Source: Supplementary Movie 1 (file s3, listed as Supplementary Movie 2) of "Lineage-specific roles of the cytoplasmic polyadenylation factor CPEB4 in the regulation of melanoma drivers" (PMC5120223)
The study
The authors ask what the cytoplasmic polyadenylation factor CPEB4 does in human melanoma cells, by depleting it with shRNAs and comparing with control shRNA.

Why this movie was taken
To follow the cell cycle in living cells of the control or CPEB4-depleted condition. SK-Mel-103 human melanoma cells in culture carry the FUCCI reporters: RFP-Cdt1 (red, G1 phase) and GFP-Geminin (green, S/G2/M phases). Fluorescence is overlaid on bright-field, in a single panel. Cells were plated at day 10 after shRNA transduction. Stated interval 10 min, for about 19 h; the printed clock runs from 0.00 to 18.24 h. No scale bar is visible in the frames supplied.

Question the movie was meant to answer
How do the reporter colours of individual cells change over time, and do cells divide, and with what appearance?

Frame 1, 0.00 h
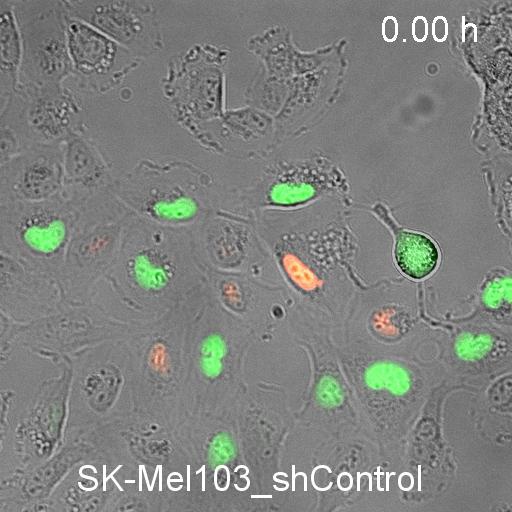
These human melanoma cells grow as a flat, asynchronous layer, and each reporter-positive nucleus shows its cell-cycle phase through regulated protein destruction. From work on FUCCI, the Cdt1 reporter builds up in G1 and is a direct substrate of SCF-Skp2, active from S-phase entry, whereas the Geminin reporter accumulates through S, G2 and early mitosis until APC/C destroys it (PMC10958192). A normal division should therefore end with Geminin lost and two daughters regaining Cdt1. CPEB4 controls translation of selected mRNAs by lengthening their poly(A) tails, so the study asks whether melanoma cells need it to complete this cycle. The printed label says control; the companion file, listed as the control, is printed shCPEB4 and shows almost only Cdt1-positive cells, so the two files were very probably swapped and these are the control cells.

At the start, about ten flat cells carry nuclear Geminin, placing them in S or G2, while about six carry Cdt1, mostly weakly, as expected in G1. Many others show neither, so they are in very early G1 or do not express detectable reporter. One cell has rounded up with Geminin spread throughout its body, still tethered by thin processes; it is probably in mitosis before anaphase, its nuclear envelope broken down and APC/C not yet acting on Geminin. Several Geminin-positive nuclei are indented beside clusters of vesicles, whose cause one frame cannot settle.

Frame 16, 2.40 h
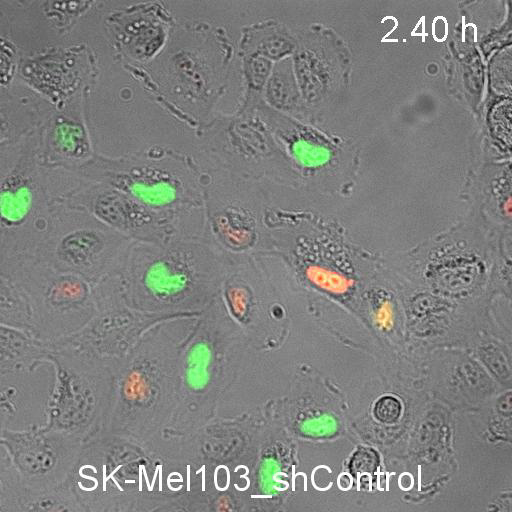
Three Geminin-positive cells complete mitosis, destroying Geminin as APC/C activity would predict and supporting the earlier mitotic reading of the rounded cell. That cell dims at 0.80 h and has no visible Geminin by 0.96 h, when its body is irregular; it then rounds again and respreads beside a Cdt1-positive neighbour. Two separate nuclei lie there by 2.40 h, so it probably divided. An edge cell runs the whole sequence: Geminin fills its contracting body at 0.64 h, it is round at 0.80–0.96 h, and two Geminin-negative daughters lie there by 1.12 h.

In a third cell, Geminin spreads out of a large bilobed nucleus at 1.44 h and fills a round body at 1.60 h; by 1.92 h the reporter is gone and the body is lobed and blebbed, probably in cytokinesis. One small round daughter is clear afterwards, while its sister has probably flattened beneath it. A larger reporter-negative cell rounds up next to it at 2.40 h, perhaps entering mitosis without detectable reporter.

Other cells are entering S phase: the Cdt1-positive neighbour gains Geminin before losing Cdt1, giving the double signal of the G1/S transition, and a previously unmarked nucleus gradually accumulates Geminin.

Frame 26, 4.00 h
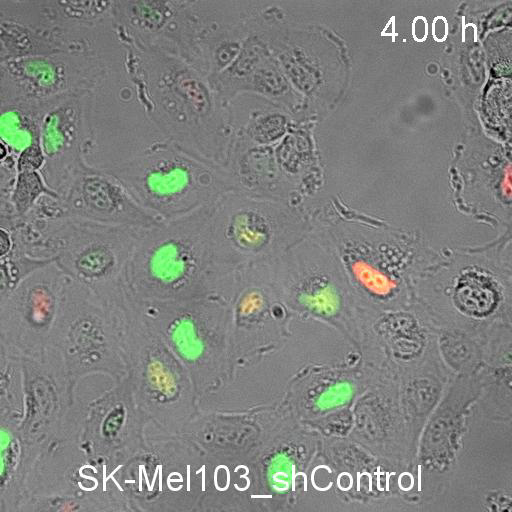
Two more Geminin-positive cells go through mitosis, each ending in sharp Geminin loss, which suggests that these cells satisfy the spindle checkpoint and activate APC/C without long delay. In the first, Geminin is still mostly nuclear as the cell draws in at 2.72 h, then fills the round body by 2.88 h, consistent with nuclear envelope breakdown. It is bright to 3.36 h, gone by 3.52 h while the cell is still round, and by 3.84 h two closely apposed daughters lie there. The second, with an indented nucleus, contracts with Geminin throughout at 3.52 h. It is rounded on retraction fibres at 3.68 h and becomes two touching daughters with only faint Geminin at 3.84 h, which is lost by 4.00 h.

The reporter-negative cell that had rounded up divides at 2.88 h beside the earlier small round daughter, so unmarked cells are cycling too. All of these newborn cells flatten by about 4.00 h without visible Cdt1.

Meanwhile at least three Cdt1-positive nuclei gain Geminin, and the earlier double-positive cell shifts further toward Geminin. They are probably passing from G1 into S as SCF-Skp2 begins removing Cdt1. The brightest Cdt1 nucleus barely changes, so it probably remains in G1.

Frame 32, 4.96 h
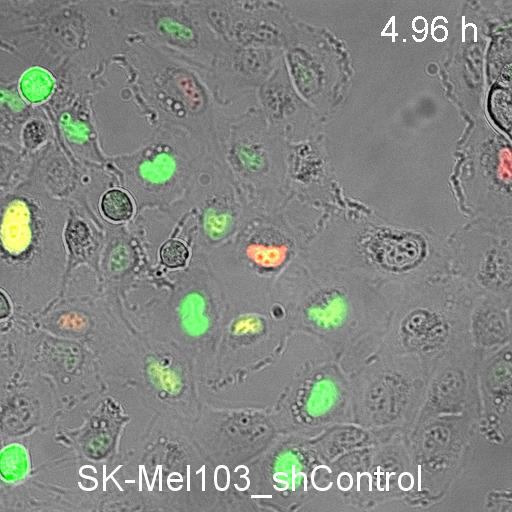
Mitosis is now common in this population, and one cell goes from mitotic entry to Geminin loss within about half an hour, strengthening the case for prompt APC/C activation. Its Geminin is still nuclear at 4.32 h and fills the whole cell body by 4.48 h, consistent with envelope breakdown. The cell is round and bright at 4.64–4.80 h, then almost Geminin-free at 4.96 h. It remains small and round, so division is not yet shown. Two other strongly Geminin-positive cells with indented nuclei have just rounded up.

A weakly Geminin-positive cell also contracts and rounds by 4.96 h, probably entering mitosis. Weak signal therefore need not mean early S phase; it may reflect low reporter expression.

Several double-positive nuclei shift further toward Geminin, consistent with S-phase progression and Cdt1 destruction. At 4.96 h a cell with a very large nucleus moves in from the edge, about twice the area of a typical labelled nucleus here and strongly positive for both reporters, so it is probably a polyploid cell at the G1/S transition. The brightest Cdt1 nucleus stays in G1 while its cell migrates, its nucleus now indented by perinuclear vesicles, so indentation is not restricted to S/G2.

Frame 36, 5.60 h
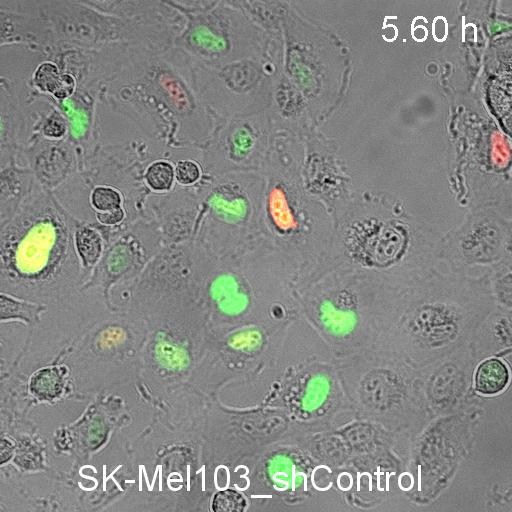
Four cells complete mitosis as pairs of Geminin-negative cells, now showing directly that loss of Geminin accompanies division. The clearest mother has a bilobed nucleus at 4.96 h. Geminin spreads through her body at 5.12 h as the envelope probably breaks down, stays bright through 5.44 h, and is gone from two touching daughters at 5.60 h. The other two strongly Geminin-positive round cells also divide. One pair still holds Geminin at 5.44 h after separating, then loses it by 5.60 h, so APC/C-driven clearance can finish after furrowing.

A round cell with only faint Geminin fades and splits as well, into daughters of seemingly unequal size, possibly because they overlap. This supports low reporter expression in some cycling cells, and two more weakly positive cells are now rounding. The newborn cells lack visible Cdt1, consistent with its delayed accumulation in G1.

Elsewhere, several double-positive nuclei shift further toward Geminin, probably advancing through S phase, while the brightest Cdt1 nucleus changes mainly in shape and orientation.

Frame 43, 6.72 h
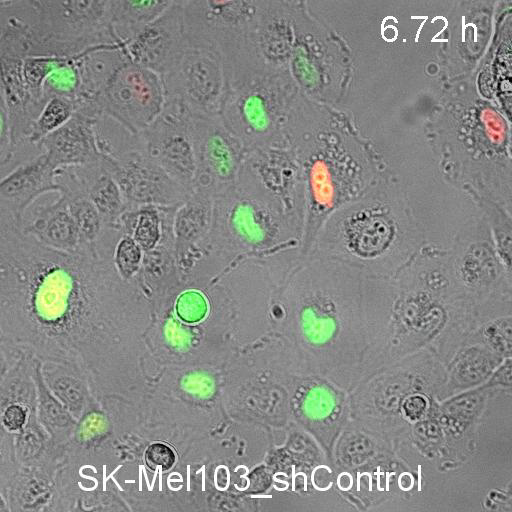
Mitosis keeps running through this population, and the cell with the bilobed nucleus has now entered it. Its Geminin is nuclear until 6.08 h, fills a contracting spindle-shaped body at 6.24 h and a smooth round body by 6.40 h, tethered by a thin process probably left as it retracted. Geminin is still bright at 6.72 h, so APC/C has probably not yet targeted it, but about 30 min after envelope breakdown this need not be a checkpoint delay.

A second strongly Geminin-positive cell is round at 6.24–6.40 h; by 6.56 h it is a faint pair, so clearance and cleavage nearly coincide. Three weakly positive cells divide at 6.08–6.24 h, one crossed beforehand by a pale band that is perhaps its metaphase plate. A reporter-negative cell, round from 5.76 h, also becomes two cells at 6.24 h, so missing signal does not mean a cell is not cycling. Earlier daughters are respreading, still without visible Cdt1.

Double-positive nuclei shift further toward Geminin, consistent with Cdt1 destruction in S phase. The very large one takes part: it loses nearly half of its Cdt1 signal in this interval while Geminin stays strong. The brightest Cdt1 nucleus changes little.

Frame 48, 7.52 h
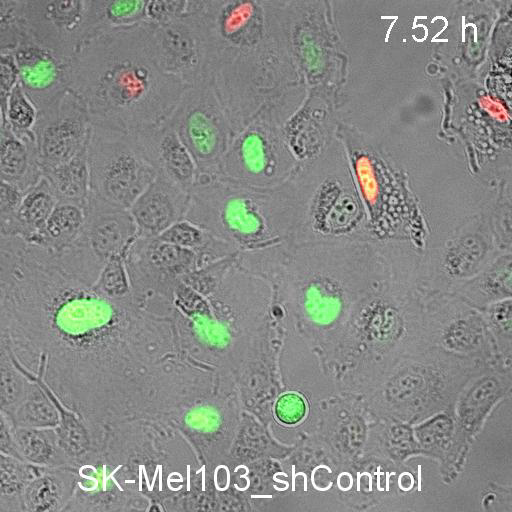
The cell that had just entered mitosis now divides, which confirms that it met no prolonged checkpoint delay. Its Geminin is still bright at 6.72 h but gone from two small, irregular daughters by 6.88 h, so APC/C-driven destruction and cleavage both fall within one 10-min step. By 7.52 h the daughters have elongated and are respreading, without visible Cdt1.

Another strongly Geminin-positive cell takes its place. Its signal is nuclear at 6.88 h and fills a contracting body with retraction fibres by 7.04 h, as expected once the nuclear envelope breaks down. It is round from 7.20 h and keeps Geminin at 7.52 h, so it is probably still before anaphase.

The very large double-positive nucleus continues its steady Cdt1 loss: about two-thirds of what remained at 6.72 h is gone by 7.52 h while Geminin stays strong, consistent with advance into S phase. Two previously unmarked nuclei perhaps begin to accumulate faint Geminin. The brightest Cdt1 cell contracts into a compact, vesicle-packed shape, but its nucleus keeps Cdt1, so this is motility or retraction, not mitotic rounding.

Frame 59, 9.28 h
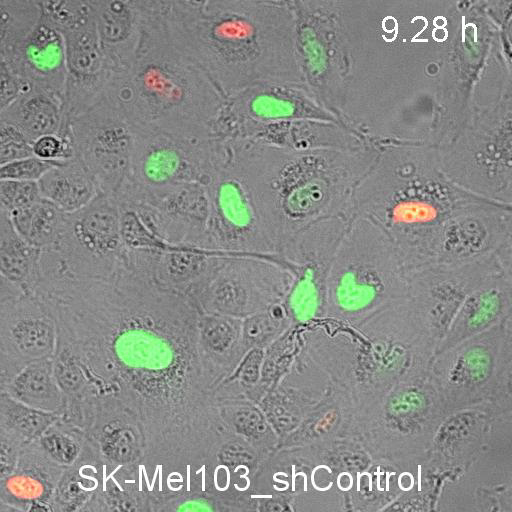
The cell that was round and Geminin-positive leaves mitosis. Its signal is bright at 7.52 h and gone by 7.68 h from an irregular, lobed body; by about 8.16 h two flat nuclei separated by a cell border lie there, probably its daughters. This again fits a short arrest and abrupt APC/C-driven clearance. A reporter-negative cell is round at 8.64 h and has become two small cells putting out processes by 8.96 h, clear evidence again that unmarked cells also divide.

S-phase entry is more prominent now. Three faint or unmarked nuclei gradually build up Geminin without an obvious Cdt1 stage, probably because their Cdt1 reporter is low. The very large nucleus has no detectable Cdt1 from 7.84 h, about 3 h after it appeared double-positive, completing its move into S/G2, while several strongly Geminin-positive cells stay flat. One small nucleus weakly gains Cdt1, as expected in G1, but its parentage is untraced.

The vesicle-packed Cdt1 cell flattens again and keeps Cdt1, confirming that its contraction was not mitotic. Another reporter-negative cell near the far edge has stayed contracted since 7.84 h, with its fate unclear.

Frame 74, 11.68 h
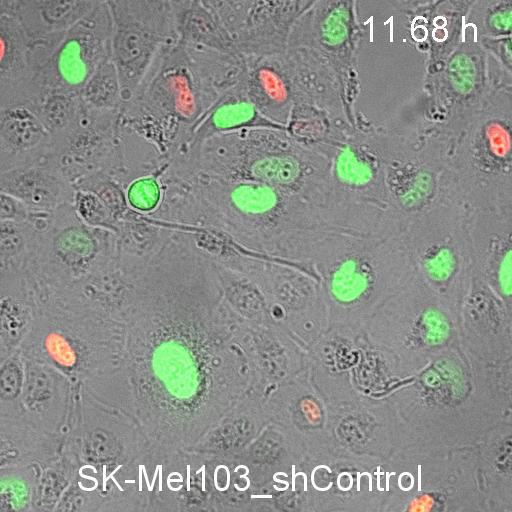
These cells keep alternating slow Geminin build-up with quick mitotic clearance. The strongly Geminin-positive cell with an indented nucleus is still flat at 10.24 h, contracts with Geminin throughout at 10.40 h and is round at 10.56–10.72 h. At 10.88 h only faint signal remains in a body that is starting to furrow, and by 11.04 h it is two touching, Geminin-negative daughters that then respread, so APC/C-driven destruction and cleavage run together. A moderately Geminin-positive cell is flat until 11.20 h, lets Geminin out of its nucleus by 11.36 h and is round, on retraction fibres, by 11.68 h. A paler band crosses it, perhaps a metaphase plate.

More cells are moving through S phase: at least two nuclei gradually brighten in Geminin, and two others become newly, faintly positive. The very large nucleus stays flat and Geminin-positive. Several unmarked nuclei begin to show weak Cdt1, consistent with its delayed return in G1, though none can be traced to a division seen here. The contracted reporter-negative cell elongates again by 10.40 h without visibly dividing.

Other Cdt1-positive cells remain in G1. One strongly Geminin-positive cell migrates past its neighbour with a tapered nucleus, so these cells stay motile in S/G2. The brightest Cdt1 cell moves out of view, leaving its fate unknown.

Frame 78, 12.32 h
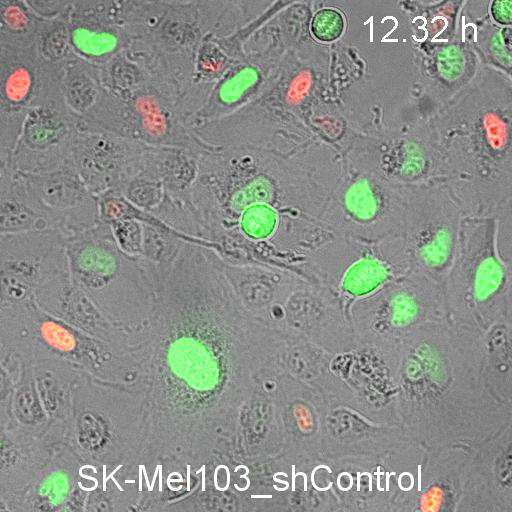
The cell suspected of being in metaphase now divides, which supports reading its pale band as chromosomes excluding Geminin. Round and bright at 11.68 h, it is two touching round daughters with only faint Geminin by 11.84 h, and these have begun to flatten by 12.00 h. APC/C-driven destruction and cleavage again fit within about one 10-min step.

Three more cells enter mitosis close together. The one with an indented nucleus is flat at 11.84 h; by 12.00 h Geminin fills its spindle-shaped body, probably after envelope breakdown, and by 12.16 h it is round on retraction fibres. Its weakly Geminin-positive neighbour keeps an intact nucleus, so the two were separate cells, not one binucleate cell. The cell with a bilobed nucleus follows at 12.16 h and is still rounding. A moderately positive cell is round by then too. All three retain Geminin, as expected before anaphase.

Elsewhere, one unmarked nucleus gains faint Geminin, perhaps entering S phase, while the clearly Cdt1-positive cells remain in G1.

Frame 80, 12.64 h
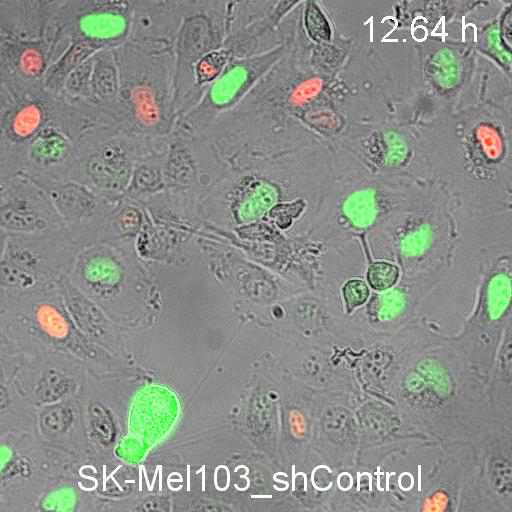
All three cells that had entered mitosis leave it, again pointing to prompt APC/C activation, while an unusually large cell enters. The moderately positive cell is two touching, Geminin-negative daughters by 12.48 h. The cell that had a bilobed nucleus is still round and bright then, but by 12.64 h it is two separate daughters with only faint Geminin, so that nuclear shape did not prevent division. The third cell, crossed by a paler band at 12.48 h that is perhaps its metaphase plate, becomes an angular, Geminin-negative body; two daughters are not resolved.

The giant entering mitosis is the cell with the very large nucleus that was double-positive from 4.96 h and lost its Cdt1 by 7.84 h, so it comes to mitosis about 4.6 h after completing that switch. It shows mostly nuclear signal at 12.32 h, then Geminin throughout its contracting body by 12.48 h, consistent with nuclear envelope breakdown. By 12.64 h it is pear-shaped, with long retraction fibres. Its small lobe is probably a bleb or incompletely retracted cytoplasm rather than a daughter, since Geminin remains bright. A nucleus two to three times the area of its neighbours' suggests polyploidy, but DNA content is not shown.

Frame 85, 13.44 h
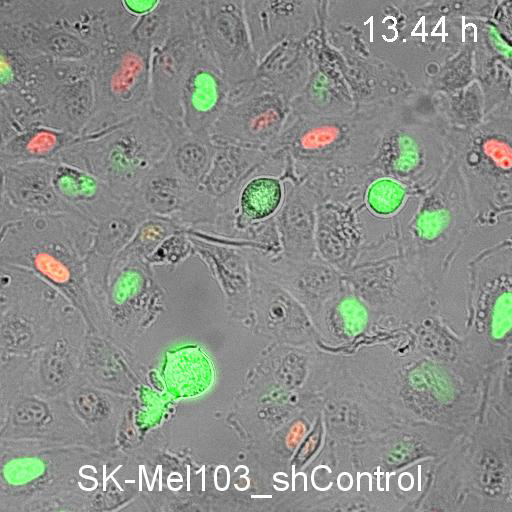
The giant Geminin-positive cell is the first here to linger in mitosis. Geminin still fills it at 13.44 h, nearly an hour after envelope breakdown, while others cleared it in roughly 20–50 min. APC/C has probably not yet acted on Geminin; extra chromosomes or a disordered spindle could be holding the checkpoint, though neither is visible. Its surface blebs vigorously, and a ragged Geminin-filled lobe stays joined to the round body, more consistent with uneven cortical contraction than cytokinesis. Early cell death remains possible.

Elsewhere the usual sequence continues. A moderately positive cell contracts at 12.80 h, is round through 13.12 h, then becomes a blebbed, Geminin-negative body by 13.28 h and is flattening by 13.44 h, its daughters unresolved. Three others enter mitosis: Geminin spreads through one contracting body at 13.12 h, and all three are round and Geminin-positive by 13.44 h. The pair born by 12.64 h respreads, while one weakly Cdt1-positive nucleus gains Geminin, suggesting G1/S transition.

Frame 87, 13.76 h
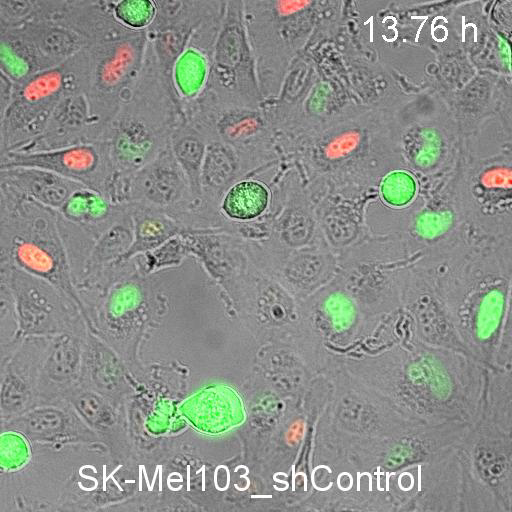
The giant cell is still held in mitosis about 1.3 h after its nuclear envelope broke down. It keeps bright Geminin throughout, so APC/C has probably not cleared the reporter and checkpoint arrest remains plausible. Its cortex is highly unstable: a finger-like, Geminin-filled protrusion appears at 13.60 h and is gone by 13.76 h, when the body becomes teardrop-shaped. The narrow neck leads to the same ragged, apparently anchored lobe, so it need not be a cleavage furrow. Retained Geminin argues against membrane rupture so far.

Among the three round cells, one loses much of its Geminin between 13.60 and 13.76 h while still undivided, suggesting that APC/C has just become active. The other two keep their signal. Two more cells enter mitosis: one is flat at 13.44 h and round by 13.60 h, while another has nuclear Geminin at 13.60 h that fills its contracting, spindle-shaped body by 13.76 h.

Separate Cdt1- and Geminin-positive nuclei move in from the edge, probably two cells that overlapped earlier, not one at G1/S.

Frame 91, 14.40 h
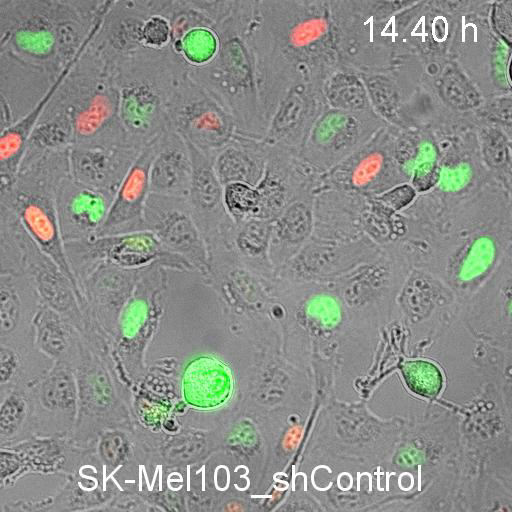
The surrounding cells keep leaving mitosis while the giant cell stays arrested. The edge cell whose Geminin was falling is two Geminin-negative daughters by 13.92 h, so its APC/C-driven destruction had begun before visible cleavage. The weakly labelled round cell behaves similarly: its Geminin has dropped by about a quarter at 13.92 h while it is undivided, and by 14.08 h it is two touching, Geminin-negative daughters. In the third, Geminin stays bright through 14.08 h, about an hour after its envelope broke down, and is gone from two daughters by 14.24 h, so ordinary cells vary somewhat in how long they hold it. These daughters are respreading by 14.40 h.

The giant cell holds bright Geminin nearly 2 h after envelope breakdown. Its transient blebs subside and it becomes smooth and round, while its side lobe dims by about 40% between 14.24 and 14.40 h. The lobe's cytoplasm has probably drained back into the body, though detachment or local rupture is possible; either fits poorly with a daughter.

A large, moderately Geminin-positive cell enters mitosis, with Geminin filling its retracting body by 14.24 h. One double-positive nucleus shifts toward Geminin, consistent with S-phase entry.

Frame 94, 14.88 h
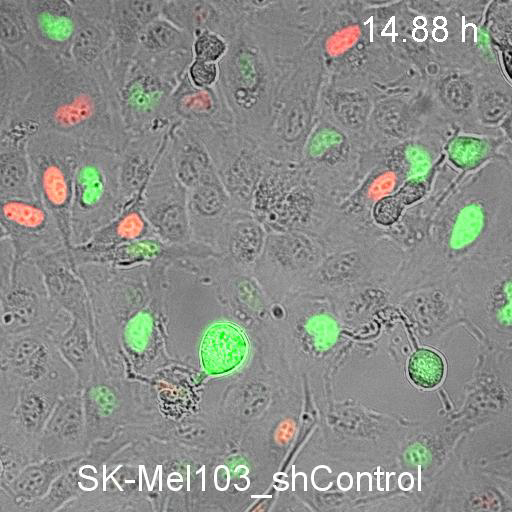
The giant cell remains arrested about 2.4 h after envelope breakdown, with bright Geminin still filling it, so APC/C has probably not cleared the reporter. Its body goes from round to pear-shaped by 14.72 h, again without cleavage. The side lobe has by contrast lost essentially all its Geminin by 14.72 h, leaving a vesicle-packed remnant in the same place, still joined to the giant by a narrow Geminin-containing neck. One part emptying while the body stays bright points to cytoplasm draining or leaking locally, not to cell-wide APC/C activation. A weak Cdt1 signal beside the remnant was already there while the lobe was full, so it probably belongs to a neighbouring G1 nucleus.

Ordinary mitoses continue around it. The bright round cell is undivided at 14.40 h but two touching, Geminin-negative daughters by 14.56 h, so clearance and cleavage again occur within one step. The moderately positive cell becomes round on retraction fibres and keeps Geminin, which is not yet a long delay. Another cell has nuclear Geminin at 14.72 h, and by 14.88 h it fills a contracting body, probably after envelope breakdown.

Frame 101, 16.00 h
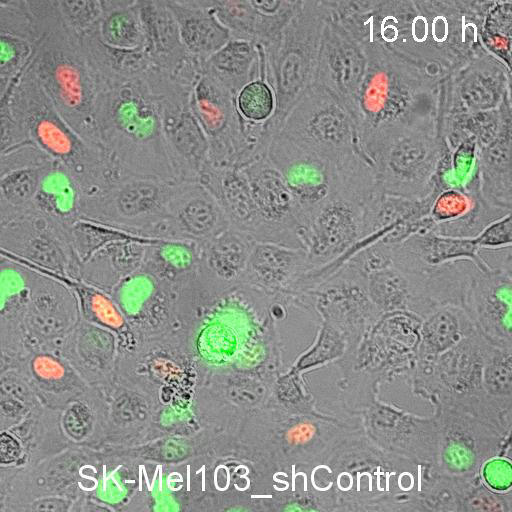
The giant cell stays in its abnormal mitosis, now about 3.5 h after envelope breakdown, and becomes more unstable. By 15.04 h it has no visible neck to the emptied, vesicle-packed lobe, which stays behind, and blebs appear on its surface. By 15.20 h a second ragged lobe has bulged out, and it enlarges until 15.36 h. This could be an attempted cleavage, but both parts keep bright Geminin and soon overlap again as a smooth sphere against a fringed mass. Continued APC/C inhibition with failing cortical control is more likely than division; early death or abnormal respreading is possible. A flat neighbouring nucleus with weak Geminin and some Cdt1 is visible beside the new lobe at 15.20–15.36 h, then is partly covered by it.

Its neighbours divide promptly. The cell on retraction fibres becomes two Geminin-negative daughters by 15.04 h. The cell that had just entered mitosis is round at 15.04–15.20 h and has lost Geminin by 15.36 h. In two large Geminin-positive cells, Geminin spreads through the body at 15.04 and 15.36 h. The first still holds Geminin in both halves at 15.68 h; the second is a faintly labelled, blebbed body at 15.84 h. Both have become Geminin-negative, respreading pairs by 16.00 h. The arrest is therefore particular to the giant cell. A weakly Geminin-positive cell rounds up at 16.00 h.

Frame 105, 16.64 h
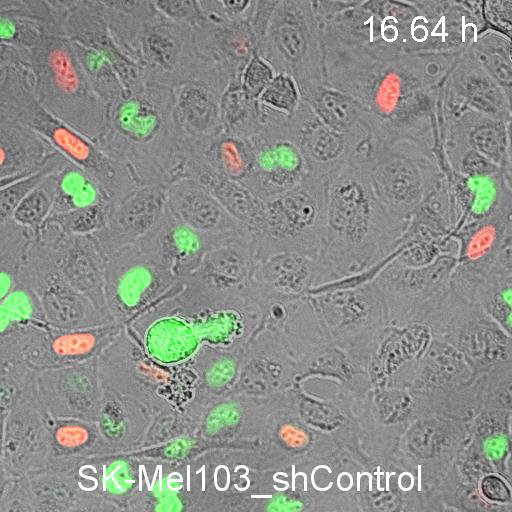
The giant cell is still arrested about 4.2 h after envelope breakdown, and its sphere now pulls away from the fringed mass, remaining joined to it by a broad neck. The two parts overlap at 16.00 h and are drawn out from 16.32 h, but both keep bright Geminin, so APC/C has probably still not cleared it. The separation therefore looks more like unstable cortical contraction than normal cytokinesis, although failed cleavage is possible. As the giant shifts, the flat neighbouring nucleus that its lobe had partly covered emerges intact. Its Cdt1 signal fades by 16.64 h while Geminin stays, so this bystander is probably passing from G1 into S phase beside the arrested cell.

Other cells divide normally. The weakly Geminin-positive cell is round through 16.32 h, then two touching, Geminin-negative daughters by 16.48 h, each crossed by a dark band, probably segregated chromosomes. They are already flattening by 16.64 h. The bright round cell near the edge is a faintly labelled pair by 16.16 h and Geminin-negative by 16.32 h, so clearance again accompanies cleavage.

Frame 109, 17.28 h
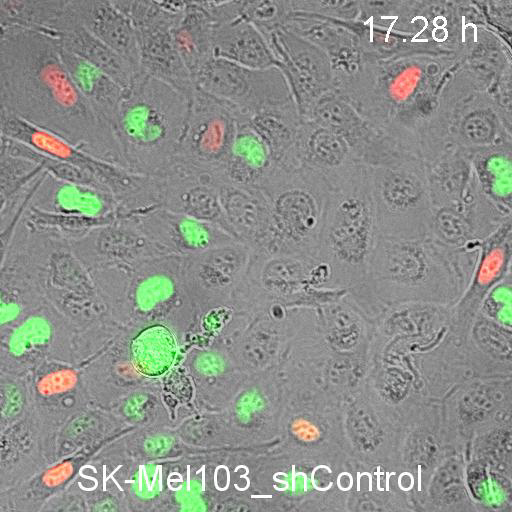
The giant cell is still arrested about 4.8 h after envelope breakdown, and it is now pinching away from its second lobe without leaving mitosis. Their broad neck thins from 16.80 h, is beaded by 16.96 h and is a broken-looking string of vesicles by 17.28 h. The lobe shrinks to a small fragment as the main body rounds up. Both keep Geminin, so APC/C has probably not cleared it. The unequal, blebbing separation looks like shedding of cytoplasm, perhaps with early apoptotic fragmentation, rather than cytokinesis. The smooth, bright sphere argues against rupture so far. The emptied first lobe lies against the sphere again and persists, putting out fine processes, so it has not simply disintegrated.

The Cdt1 signal beside it is hidden by the sphere around 16.96–17.12 h, then reappears on its other side, away from the vesicle-packed lobe, which supports a separate G1 cell.

Elsewhere, the latest daughters finish flattening without visible Cdt1, and one weakly Geminin-positive nucleus brightens, consistent with S-phase progression. No clear new mitotic entry appears.

